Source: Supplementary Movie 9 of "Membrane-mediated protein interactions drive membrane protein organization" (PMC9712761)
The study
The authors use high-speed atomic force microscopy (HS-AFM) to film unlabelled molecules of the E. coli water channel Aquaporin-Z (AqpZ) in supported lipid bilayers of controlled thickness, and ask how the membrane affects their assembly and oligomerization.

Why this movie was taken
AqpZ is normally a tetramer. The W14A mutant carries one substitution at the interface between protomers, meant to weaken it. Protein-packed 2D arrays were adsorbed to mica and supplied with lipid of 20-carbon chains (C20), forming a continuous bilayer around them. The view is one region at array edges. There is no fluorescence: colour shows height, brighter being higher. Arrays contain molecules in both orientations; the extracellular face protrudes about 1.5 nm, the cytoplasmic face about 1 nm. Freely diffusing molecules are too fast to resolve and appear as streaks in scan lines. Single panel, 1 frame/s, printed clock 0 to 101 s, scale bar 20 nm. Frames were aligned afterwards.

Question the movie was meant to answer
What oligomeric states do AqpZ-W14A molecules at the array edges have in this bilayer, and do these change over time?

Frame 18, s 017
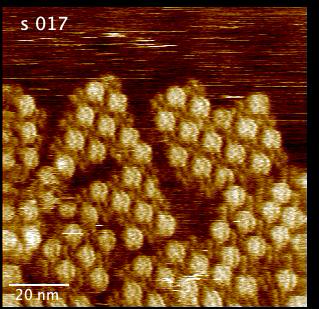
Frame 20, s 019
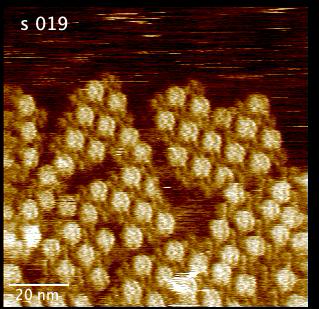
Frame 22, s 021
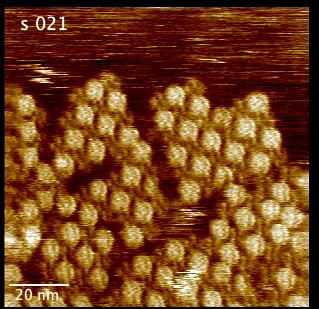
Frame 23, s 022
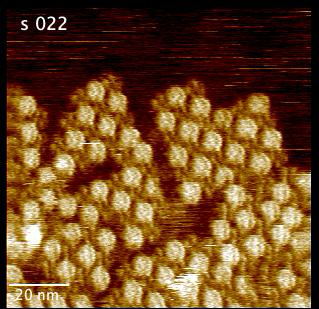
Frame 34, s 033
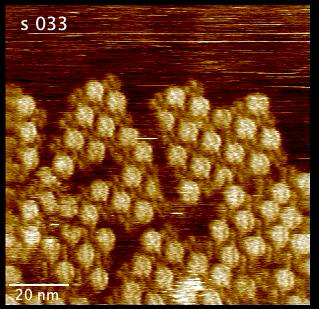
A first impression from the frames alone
Edge molecules become partial in place: the lipid-facing side is lost and the lattice-held side stays. Frames: the central-gap molecule is full-sized through s014, about half width from s015, and still reduced at s101 without leaving its site. Two other edge molecules also end up missing the lipid-facing side. Established: AqpZ is normally a tetramer, and W14A removes side-chain contacts at the protomer interface. Inference: the array may hold protomers that touch neighbours while exposed ones dissociate, leaving stable dimers or trimers that would be hard to see in free solution. A fixed tilt could give a similar outline, and no protomer was seen leaving.

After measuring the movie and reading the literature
Edge water-channel tetramers lose their outward-facing subunits
In one movie, four of the four-part water-channel molecules next to gaps in a packed array abruptly lose the part facing the gap while the parts touching neighbours stay; the source paper already reports, counts and pictures this.

AqpZ normally stands as a four-lobed tetramer. The question was whether molecules at array edges lose their exposed side while the lattice-held side stays, and whether this means protomers dissociating from a weakened mutant.

What could not be tested comes first: no protomer was seen leaving, imaging force was never varied, and no wild-type movie is supplied.

The observation is real. A fixed-rule scan found 39 sites that are whole in at least one time window. Four show a clear, lasting, localised loss: 3 of 22 bordering open lipid, and 1 of 17 inner sites, which faces a narrow cleft. In 4 of 4 the lost part lies within 45 degrees of the most open side. The central-gap molecule is whole in frame 15 and about half-width in frame 16; its outer side falls from 0.70 to 0.28 of full height. The left flank steps at s033 and the left-gap bank at s047, as first reported; another site steps at s005. Control tetramers do not lose a side. Drift is excluded.

Some results go against a simple picture. The shuffle test was uninformative, because controls passed it. At the central gap the outermost octant recovers from 0.13 to about 0.3-0.4 even in low-noise frames, and the inner side dips. That molecule shifts, tilts slightly or refills a little, though it stays reduced. The other three keep the height of the remaining part, with a notch confined to two octants, which fits missing protomers better than tilt.

In Movie 10, same mutant and lipid, one measured molecule goes from 0.76 to 0.05 to 0.36 on its outer side while its inner side stays at 0.64-0.65: loss, then partial return. In C18, sampled frames of Movies 5 and 6 show none by eye; Movie 4 was opened but not inspected.

The source paper reports all of this. Figure 4a circles apparently the same four molecules. Figures 4c-e and 5 draw outward protomers lost and lattice-facing ones kept, and Figure 4f counts states by neighbour number. The text credits 'protomer stabilization with the array molecules' and gives about 10% non-tetramers, under 2% for wild type, none found in thinner bilayers. The first reader's proposed checks were largely done there, apart from lower force.

Seen: localised loss in place. Inferred: that protomers left, and why. Replacement by a ready-made dimer within one second, or help from the tip, remains possible. The finding is correct and not new.

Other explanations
1) Fixed tilt of a whole tetramer (0.05 overall, more at A than elsewhere). For: A's profile slopes and its remainder shifts slightly. Against: C, L and B are notched in only two of eight octants with the opposite side at 0.73-0.96. Lobes were not counted rigorously. 2) Tip-assisted removal (0.15 as a contributor, not exclusive). For: continuous scanning, no force series. Against: paper's wild-type and thinner-lipid controls; my C18 check is by eye only. 3) Whole-molecule exchange within one frame, with a ready-made dimer or trimer replacing the tetramer (0.1). For: 1 frame/s cannot exclude it. Against: same site, inner rim nearly unchanged. 4) Drift, scaling or bad frames (<0.02): controls in the same frames do not lose a side.

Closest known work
Nearest: PMC9712761, the source (opened): same movie, sites and interpretation; nothing of substance is left as new. PMC11554575 (opened): commentary on Lansky et al. 2023, HS-AFM of reversible protomer exchange between TRPV3 tetramers and pentamers via membrane diffusion; same kind of exchange, different protein, and the passages read mention no lattice. PMC12412613 (passages opened): HS-AFM of FocA and GlpF clusters; GlpF described as stable tetramers. PMC10178869 (passages opened): AqpZ oligomers in detergent and nanodiscs, about stacking. PMC6412381 (abstract only): oligomerization-impaired GlpF.

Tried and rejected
Drift as cause. Permutation p-values as evidence: controls gave p=0 too. Noise as the full explanation of A's late outer rise: rejected, because it persists in low-noise frames. Site 20 as a fifth partial molecule: disordered region, five to six octants low. Sites 21, 25, 36, 37, 38: whole-molecule occupancy changes. A numeric C18 comparison was not run; only sampled frames were inspected. Lower imaging force and a wild-type movie cannot be tested with the files supplied.

